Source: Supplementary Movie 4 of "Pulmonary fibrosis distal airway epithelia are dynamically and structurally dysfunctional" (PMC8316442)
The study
The authors grow primary human epithelial cells from distal airways (under about 2 mm diameter) of people with idiopathic pulmonary fibrosis (IPF) and of controls without chronic lung disease. The cells form a confluent layer on porous Transwell membranes at an air-liquid interface (ALI), with medium below and air above. Layers are filmed as they mature, and cell movement is measured by particle image velocimetry.

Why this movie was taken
It is one of four films comparing control and IPF layers at an early (day 4) and a late (day 14) time of ALI culture. This one shows IPF distal epithelium at day 14; no drug or ligand treatment is mentioned. Single panel, phase contrast, greyscale, with no fluorescent marker. 20x, one image every 5 min for 200 min; the printed clock (hours:minutes) runs from 00:05 to 03:20. Scale bar 100 µm.

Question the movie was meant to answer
How much, if at all, do cells in this confluent layer move over about three hours, and how is any movement organised across the field?

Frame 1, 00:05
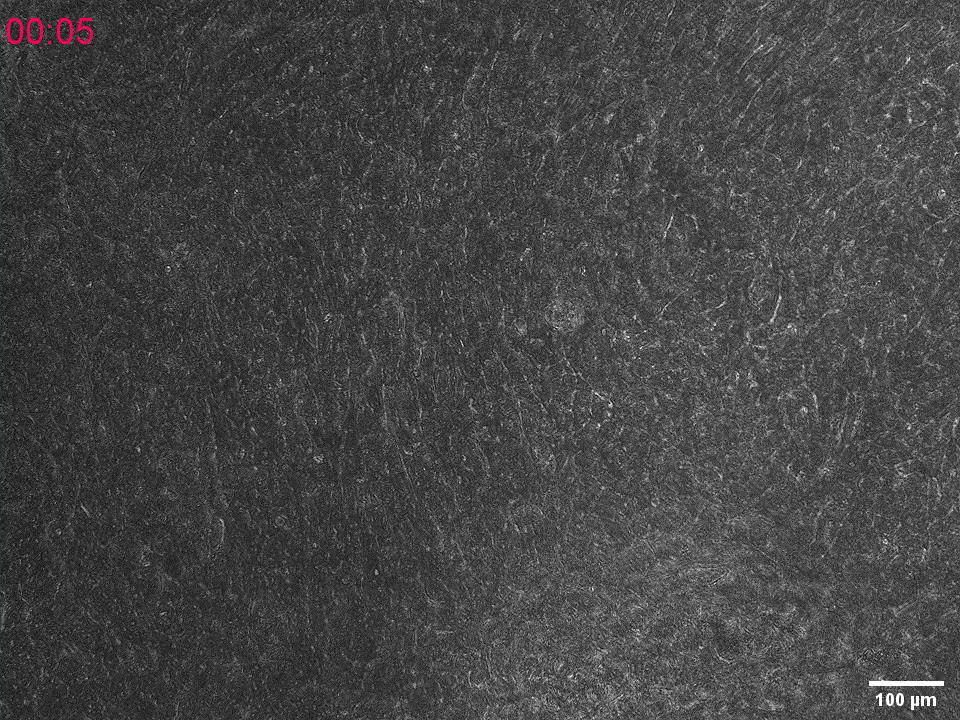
This is an airway lining rebuilt from distal airway cells of a person with IPF: epithelial cells packed into a continuous sheet on a porous membrane, fed from below and exposed to air above. Cadherin junctions couple neighbours mechanically, while actomyosin and adhesions to the membrane let each cell pull and crawl. In other airway cultures, basal cells differentiate over days to weeks into secretory and ciliated cells, and the sheet usually jams: cells become compact and cobblestone-like and stop trading places. A layer that stays or becomes unjammed flows collectively without opening gaps, typically with elongated cells aligned over long distances. The film tests which state this IPF layer occupies at day 14.

The layer looks confluent, with no bare membrane or wound edge to recruit migration. Across much of it, thin phase-bright lines, probably stretches of cell border, run roughly parallel over several hundred micrometres and their direction bends gradually, so cells seem to share an orientation well beyond their neighbours. Elsewhere the texture is finer and more disordered, with short curved outlines. Such alignment would fit a flowing sheet, but it could also be a static pattern left by earlier movement or tension, and one frame cannot show motion. The membrane's own texture blurs individual outlines, so cell shape and cell type remain uncertain.

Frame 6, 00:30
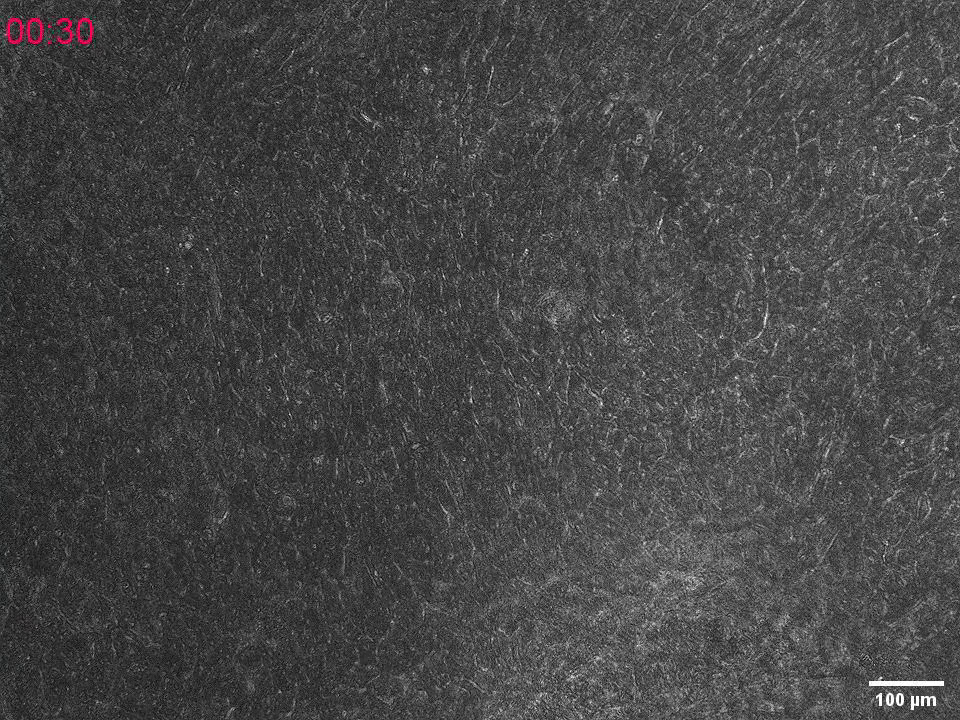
The IPF layer is moving: neighbouring cells are streaming together without opening a gap, which fits an unjammed sheet better than the static pattern left open earlier. On one side of the field, several curved borders and paired outlines slide the same way by roughly 10 to 30 µm in 25 minutes, some keeping recognisable shapes, so cells there travel largely as a group. Small specks among them, probably on the membrane, stay put, which argues against stage drift. On the opposite side, the few traceable features appear to shift in roughly the opposite direction, while a rounded patch between them hardly moves. This suggests shear or part of a broad swirl, though fading borders make the link uncertain.

Where traceable, motion runs roughly along the cells' shared orientation. Probably, cells crawl with aligned polarity on the membrane while junctions transmit their pulling to neighbours. Neighbour exchange cannot be resolved here.

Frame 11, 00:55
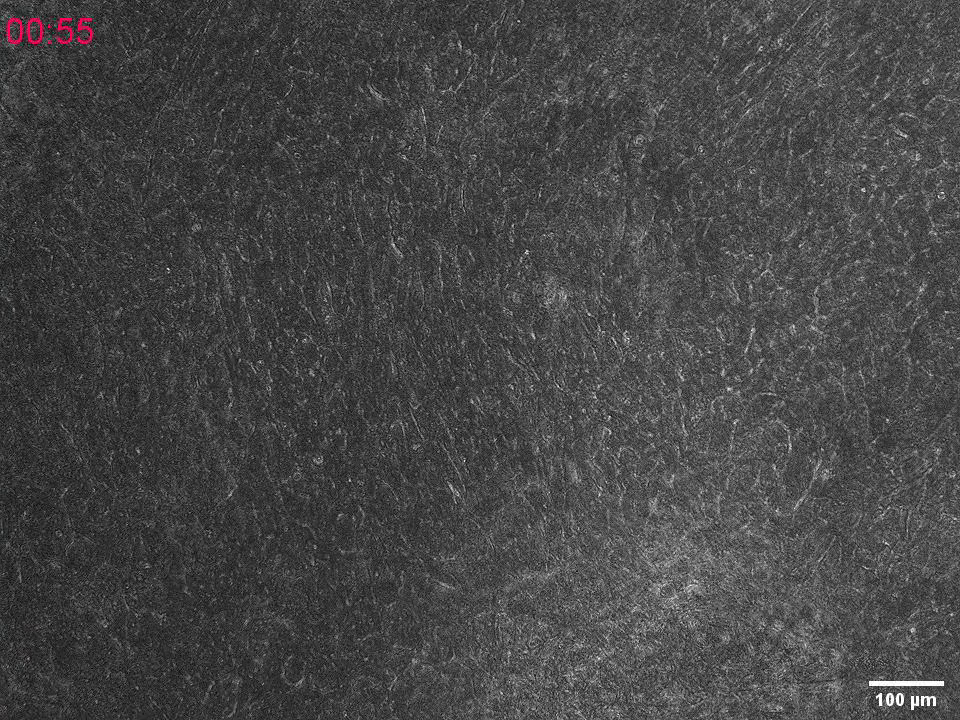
The IPF layer keeps flowing, with no burst or stall over these 25 minutes. Two neighbouring streams run in opposite directions along the cells' long axes, which strengthens the earlier suggestion of shear or a partial swirl. In each, the clearest borders travel roughly 15 to 35 µm, while isolated specks beside them stay fixed. The rounded patch is not stationary: it loses its crisp outline but is carried about 20 µm in the same direction as the aligned band. It therefore sits on the slow flank of the left-hand flow rather than at the line where the two motions cancel, which lies farther toward the right stream.

The moving borders also change shape: one long border appears shorter, and another now bends into an arch. Cells or small groups therefore probably deform as they travel, although focus changes could contribute. No gap opens, so junctions probably hold while traction on the membrane is renewed and borders remodel. That would be typical of an unjammed epithelium, but whether cells swap neighbours remains unresolved.

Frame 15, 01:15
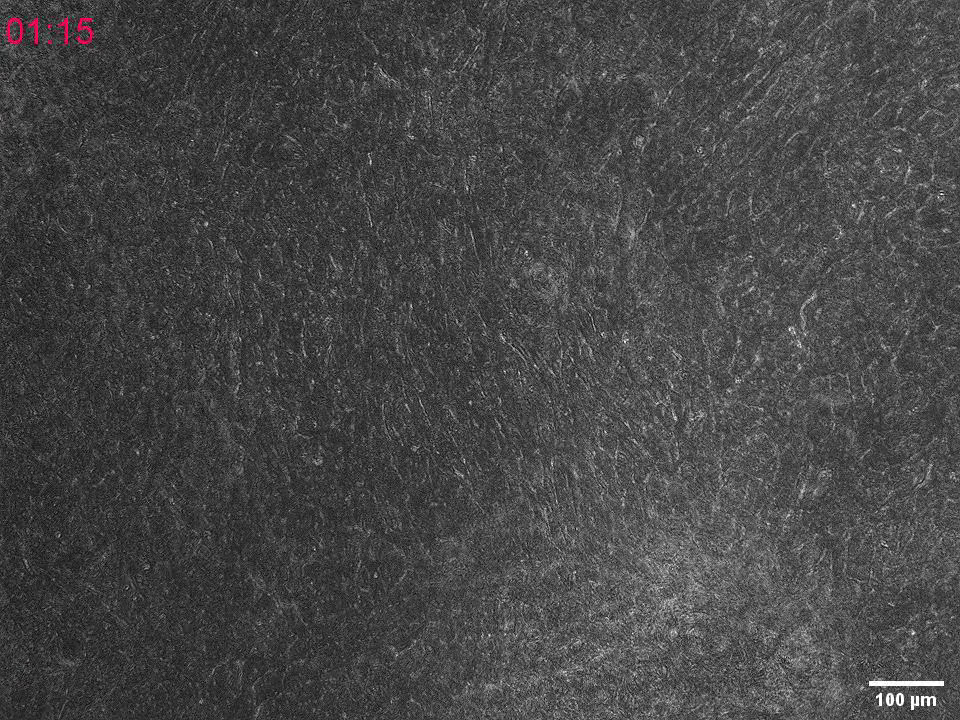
The IPF sheet keeps flowing at about its earlier pace, but neighbouring cells within a stream do not all travel equally far. In the right-hand stream, one clear border slides roughly 20 to 25 µm over 20 minutes and lengthens into a gentle S, while another nearby travels somewhat farther in the same direction. Beside them the arched border breaks up and fades within 10 minutes. Specks on the membrane stay fixed throughout, so this is cell movement.

Unequal advance would stretch some cell borders and bend others. Probably, each cell renews its adhesions and actomyosin pull at its own rate while cadherin junctions keep it coupled to its neighbours. The fading could equally be a border tilting or leaving focus. No gap opens, and I cannot confirm neighbour exchange.

The rounded patch again looks rounded, so its earlier loss of outline was probably focus rather than lasting shear deformation. It travels a further 15 µm or so with the aligned band, more slowly than the band's middle at about 1.3 µm/min, as expected for something carried on the band's flank where the flow falls off toward the opposing stream.

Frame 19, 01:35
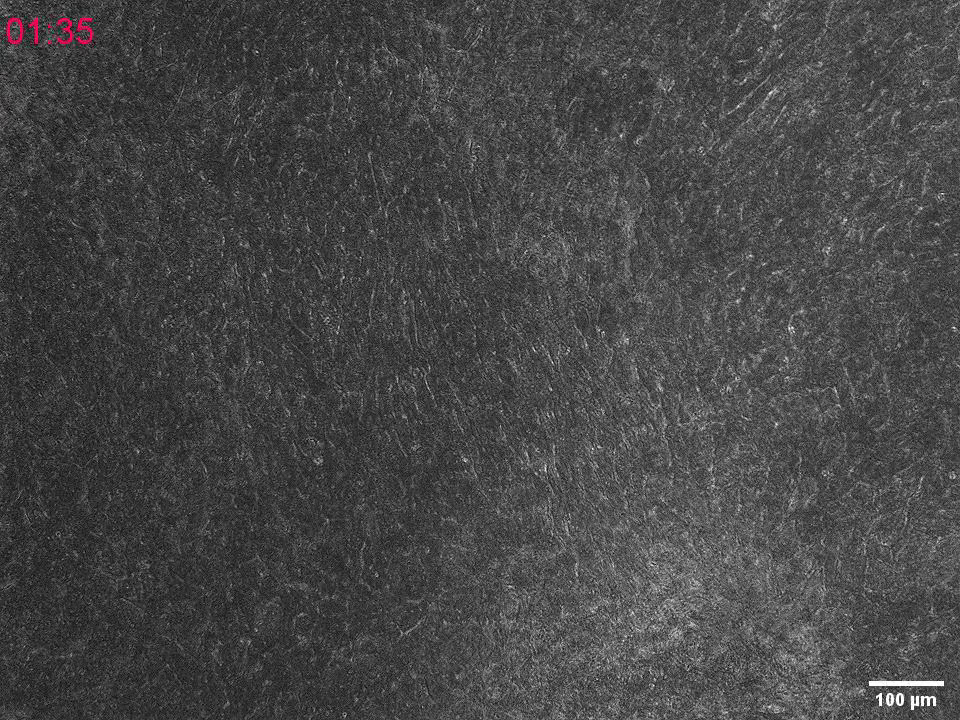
The IPF layer is still moving while keeping its long-range alignment, so the shared orientation outlasts the individual borders that display it. On the right, the S-shaped border slides roughly 15 to 25 µm in its earlier direction over 20 minutes, then shortens and largely fades. A nearby pair of borders drifts only about 10 µm and dims, while neighbouring specks stay fixed. The S-border's earlier lengthening was therefore temporary: cells probably stretch and relax as actomyosin pull varies, although a border leaving focus would look similar. The sheet stays continuous, consistent with cohesive flow.

On the opposite side, individual borders change shape too much to follow far, but the texture as a whole, including the aligned band, keeps advancing the opposite way at about 1.1 to 1.3 µm/min, so the opposing streams persist. The rounded patch blurs and sharpens as it goes, yet it is carried along with the band by roughly 25 to 40 µm, faster than before. The line where the two streams cancel has meanwhile moved farther from the patch, toward the right stream. Probably the left-hand flow is widening, drawing more cells into its direction.

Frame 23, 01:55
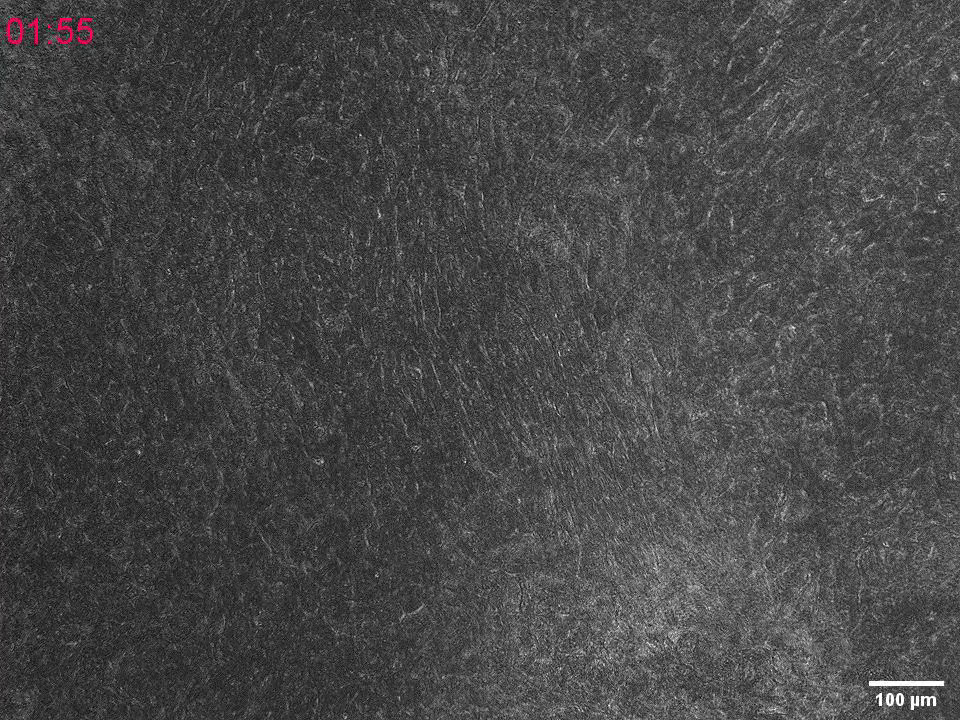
The IPF sheet is still flowing without opening a gap, as two broad opposing streams. In the right-hand stream, a hooked cell border advances steadily by about 20 to 30 µm in 20 minutes, roughly 1 to 1.5 µm/min. About half a millimetre across the layer, a short bright border travels a similar distance in nearly the opposite direction, while specks elsewhere on the membrane stay put. Stage drift could not produce this.

The aligned central band belongs to the left-hand flow: it moves as a whole at about 1.2 µm/min, within roughly 15° of the direction its cells point, and carries the rounded patch with it. The slow zone is narrower and lies beyond the band, toward the right stream, where speed falls to about 0.6 µm/min and the motion turns sideways, toward the band. Cells there are probably pulled between neighbours going opposite ways.

The elongated cells in the band stay aligned while individual borders come and go. Probably, junctional coupling and cells reorienting along local shear keep that order alive as adhesions turn over; in model monolayers, shear-aligning cell flows do build such order (PMC11459176).

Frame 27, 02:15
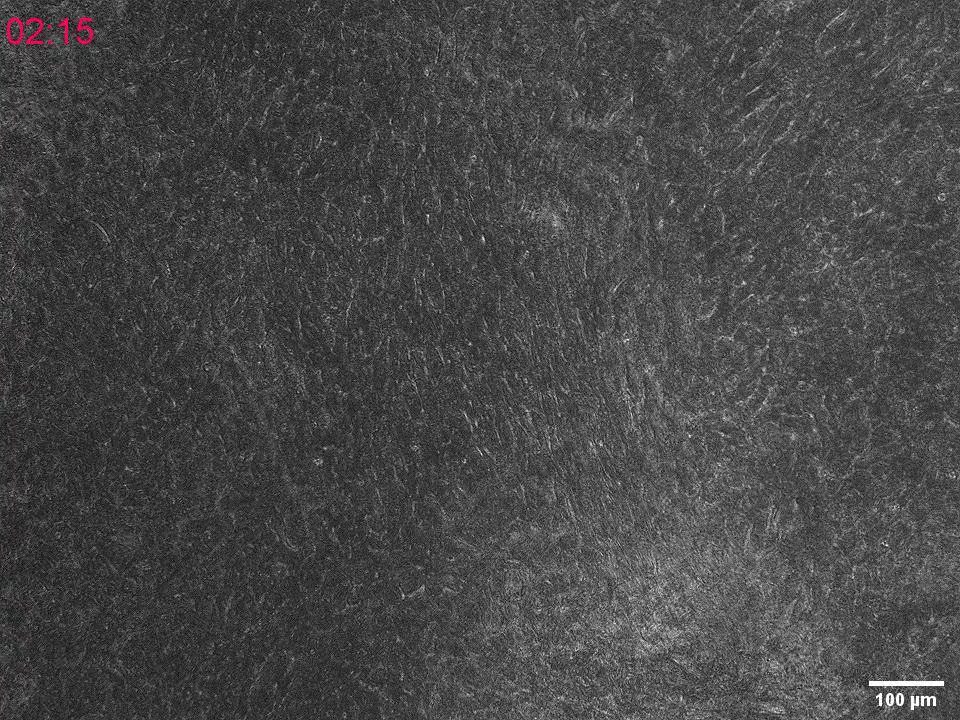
The IPF layer keeps flowing without opening a gap, but speed and direction clearly differ between regions. The short bright border in the left stream advances steadily by about 20 to 25 µm in 20 minutes, continuing its earlier direction. In the right stream the hooked border grows faint but still travels about 20 to 25 µm the opposite way, so both halves of the opposing flow persist. Membrane specks stay put. One border at the edge of the aligned central band moves less than about 10 µm, as expected close to where the two streams cancel.

The pair I read as perhaps two sides of one cell drifts obliquely by roughly 15 to 20 µm, partly along the right stream and partly toward the band; its two borders change differently, so the one-cell reading is doubtful. Halfway along, the line of reversal has shifted some 50 µm farther toward the right stream, although the cells beside it drift the other way. Cells reaching it are therefore probably turning and joining the left-hand flow.

In this zone, rounded outlines repeatedly form and fade. Cells there may be remodelling junctions between differently moving neighbours, but focus changes could also explain this, and neighbour exchange remains unproven.

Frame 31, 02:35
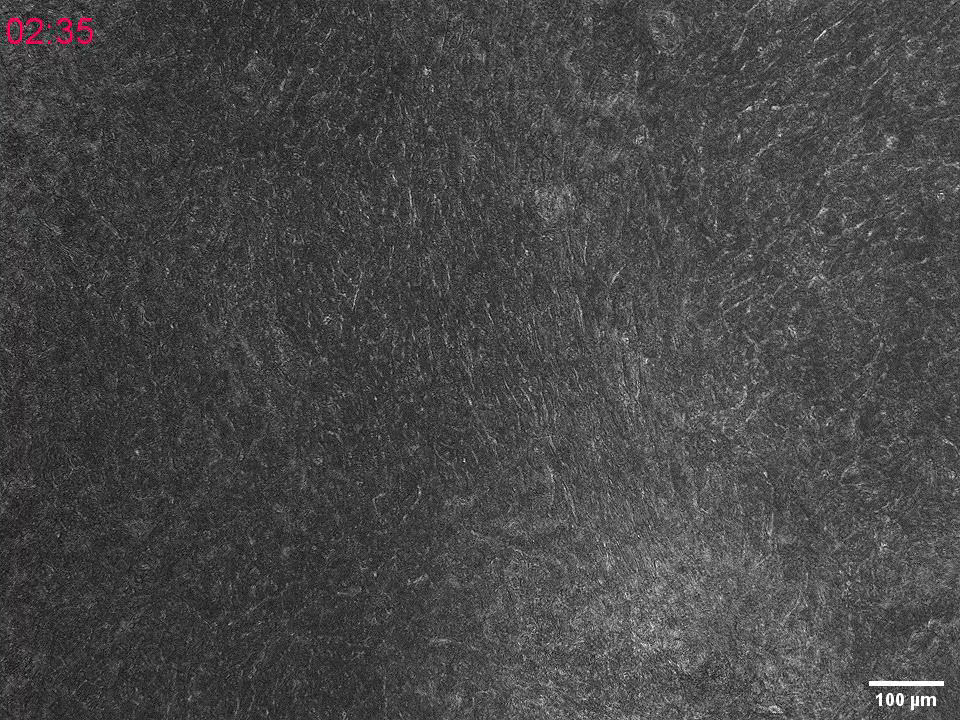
The IPF layer is still flowing without opening a gap: the aligned central band and left stream go one way at about 0.9 to 1.1 µm/min, and the right stream the other way at about 1 µm/min. Two borders at the edge of the band, facing the right stream, advance only about 10 to 15 µm in 20 minutes, in the band's direction. Membrane specks beside them stay fixed. Farther right, a curved border moves about 10 to 15 µm toward the band and in the opposite sense along it, then fades within 15 minutes. The reversal therefore lies between the band's edge and the right stream, and the band's edge creeps because it is close to that reversal.

Beyond the band's edge, some curved outlines give way to more parallel, oblique borders, and local alignment there is now about as strong as in the band itself. Cells there are probably aligning with their neighbours as crawling forces, junctional tension and shear reorient them, though different borders coming into focus could contribute. Neighbour exchange remains unresolved.

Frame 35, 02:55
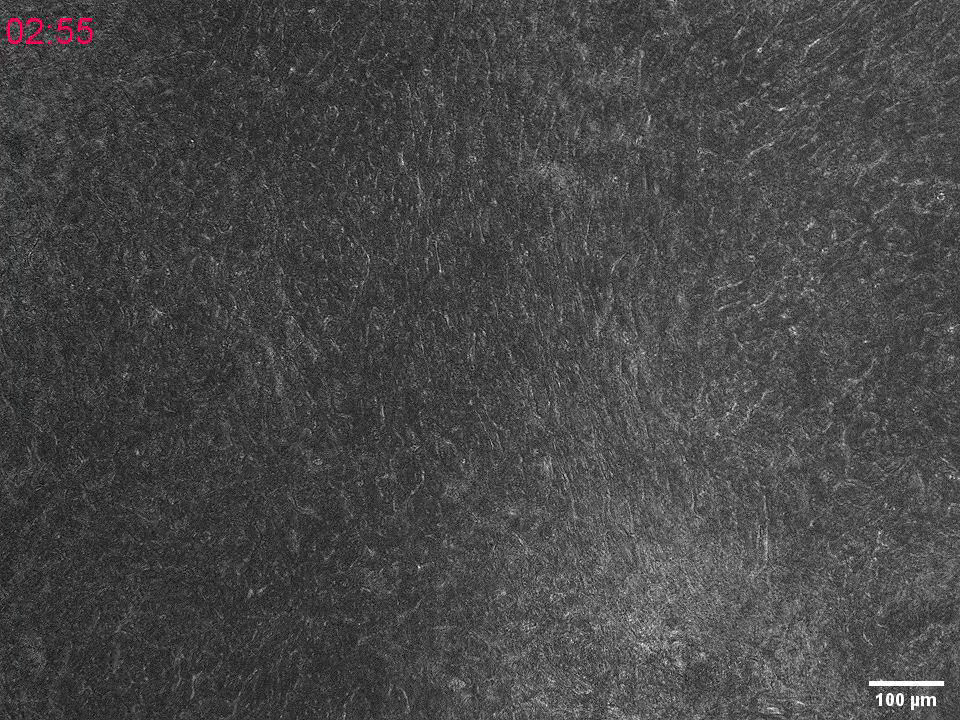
Two opposing streams still carry the IPF layer, and the cells that barely travel are those on the line between them. The aligned central band moves at about 1.1 to 1.2 µm/min; at its edge, three traceable borders advance about 10 to 25 µm in the same direction over 20 minutes, and membrane specks beside them stay fixed. Unequal advance between near neighbours fits cells coupled by junctions while each renews its own traction.

Just beyond the band, a pair of oblique borders becomes clearer and slightly more bent but shifts by only about 10 µm, mostly sideways toward the band. Farther into the right stream, an oblique border and a forked one each advance about 20 µm in the opposite direction, so that stream has not slowed appreciably. The pair is slow because the line of reversal has moved close to it. Crawling forces probably balance or turn there, as cells from the right stream come under the pull of the left-hand flow. Their oblique orientation persists, which makes real local alignment more likely than a passing focus effect. The layer remains continuous, and neighbour exchange is still unresolved.

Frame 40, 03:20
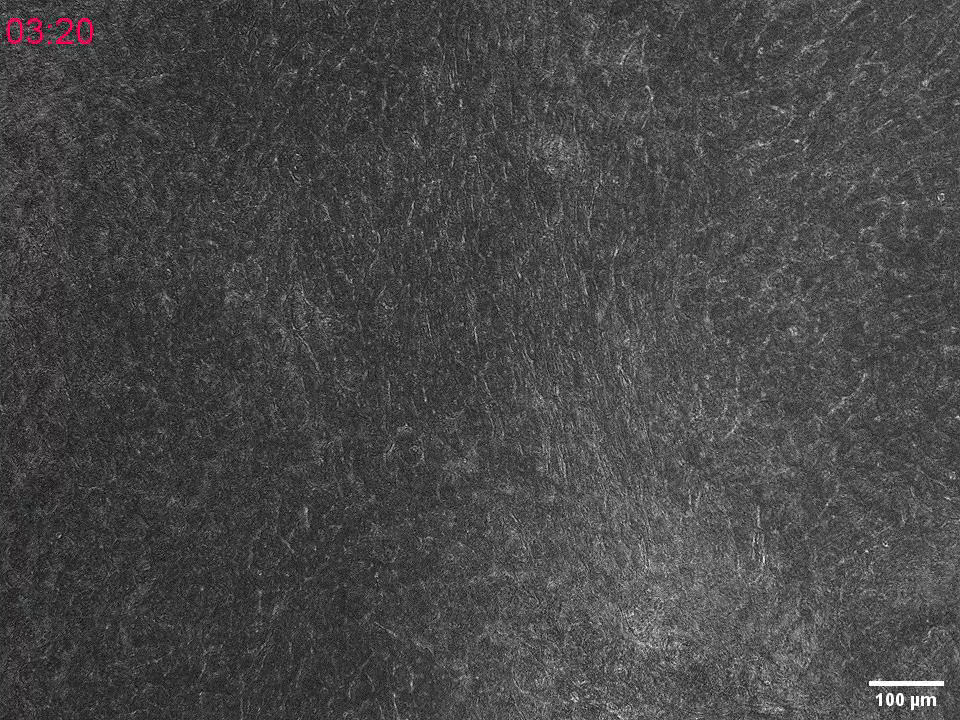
The IPF layer is still flowing in two opposing streams as the film ends. On the left side of the aligned central band, one recognisable border advances steadily by about 25 to 30 µm in 25 minutes, mostly along the cells' long axes, while a membrane speck within about 100 µm stays fixed. On the other side, an oblique border well inside the right stream travels about 25 µm the opposite way. Nearer the reversal, motion is slower: a long, thin border creeps about 15 µm with the right stream, and the oblique pair beside the band drifts about 10 µm sideways as it dims.

Over 200 minutes, then, the movement neither stops nor opens a gap, and the band keeps its alignment as individual borders change. The line of reversal has moved about 100 to 160 µm into the former right stream, where cells now move with the band. Probably, polarised crawling on the membrane, shared through cadherin junctions, sustains streams at about 1 to 1.5 µm/min. This fits an unjammed layer at day 14. Neighbour exchange is not seen directly, though cells passing in opposite directions across a few hundred micrometres make it likely; this film alone cannot show whether the flow is specific to IPF.

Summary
This confluent IPF airway layer flows throughout the film without opening a gap. Probably, each cell crawls on the membrane by actomyosin traction while cadherin junctions couple it to its neighbours. Two broad streams run in roughly opposite directions from the first half hour to the end: the left side and aligned central band one way at about 0.9 to 1.4 µm/min, the right side the other way at about 0.9 to 1.1 µm/min. Membrane specks stay fixed. Speed falls to about 0.5 to 0.7 µm/min in a zone between the streams.

The main change is where they meet. The line of reversal moves about 100 to 160 µm into the right stream over the film, although cells beside it drift toward the band. Cells arriving there therefore slow, turn and join the left-hand flow. The rounded patch shows the same widening: it travels about 220 µm along the band, at about 0.6 µm/min until 00:55 and nearly 1.3 µm/min afterwards, as the reversal recedes from it.

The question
The layer clearly moves, at a typical speed of about 1 µm/min that changes little over the film. Fixed specks exclude stage drift. Motion is collective and regional, and about nine-tenths of the moving field flows within 30° of the local cell orientation. This fits an unjammed layer at day 14; in other airway cultures, unjammed cells likewise elongate and align into migratory packs with junctions intact (PMC7542457). In the companion films, a day-14 control layer shows no detectable flow, while day-4 control and IPF layers move at roughly 0.3 to 0.7 µm/min. The contrast fits flow persisting in IPF but not in control cells, though single films do not sample donors. Neighbour exchange is not seen directly. Velocity reverses over roughly 300 µm, so cells 20 µm apart across that zone would slip about 20 to 40 µm past each other during the film, which makes exchange likely.

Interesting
First, the rounded patch may be a raised cell cluster, a small fluid-filled dome, or debris carried on the sheet. Its travel is clear, its identity unknown; confocal stacks with junction and nuclear labels would tell. Its speeding up needs no general acceleration: it passes from the slow flank into the fast stream.

Second, opposing streams beside an aligned band could mean that cells share an axis but not a polarity, as in active nematic sheets, or that this is one side of a large swirl. Antiparallel streams also arise in endothelial layers on microgrooves, where they need intact junctions (PMC9120158). A wider field, with labelled nuclei and a front–rear polarity marker, would distinguish these, and show whether cells turn at the reversal line by repolarising or by being dragged.

Third, parallel texture strengthens between the streams, by about 70% from 00:30–00:55 to the end, while the band's alignment stays nearly constant. Shear may be recruiting cells into alignment as the left-hand flow widens; focus could contribute, so confidence is moderate. Membrane-labelled cells would allow orientation mapping, and inhibiting myosin or weakening cadherin junctions would test the mechanism.

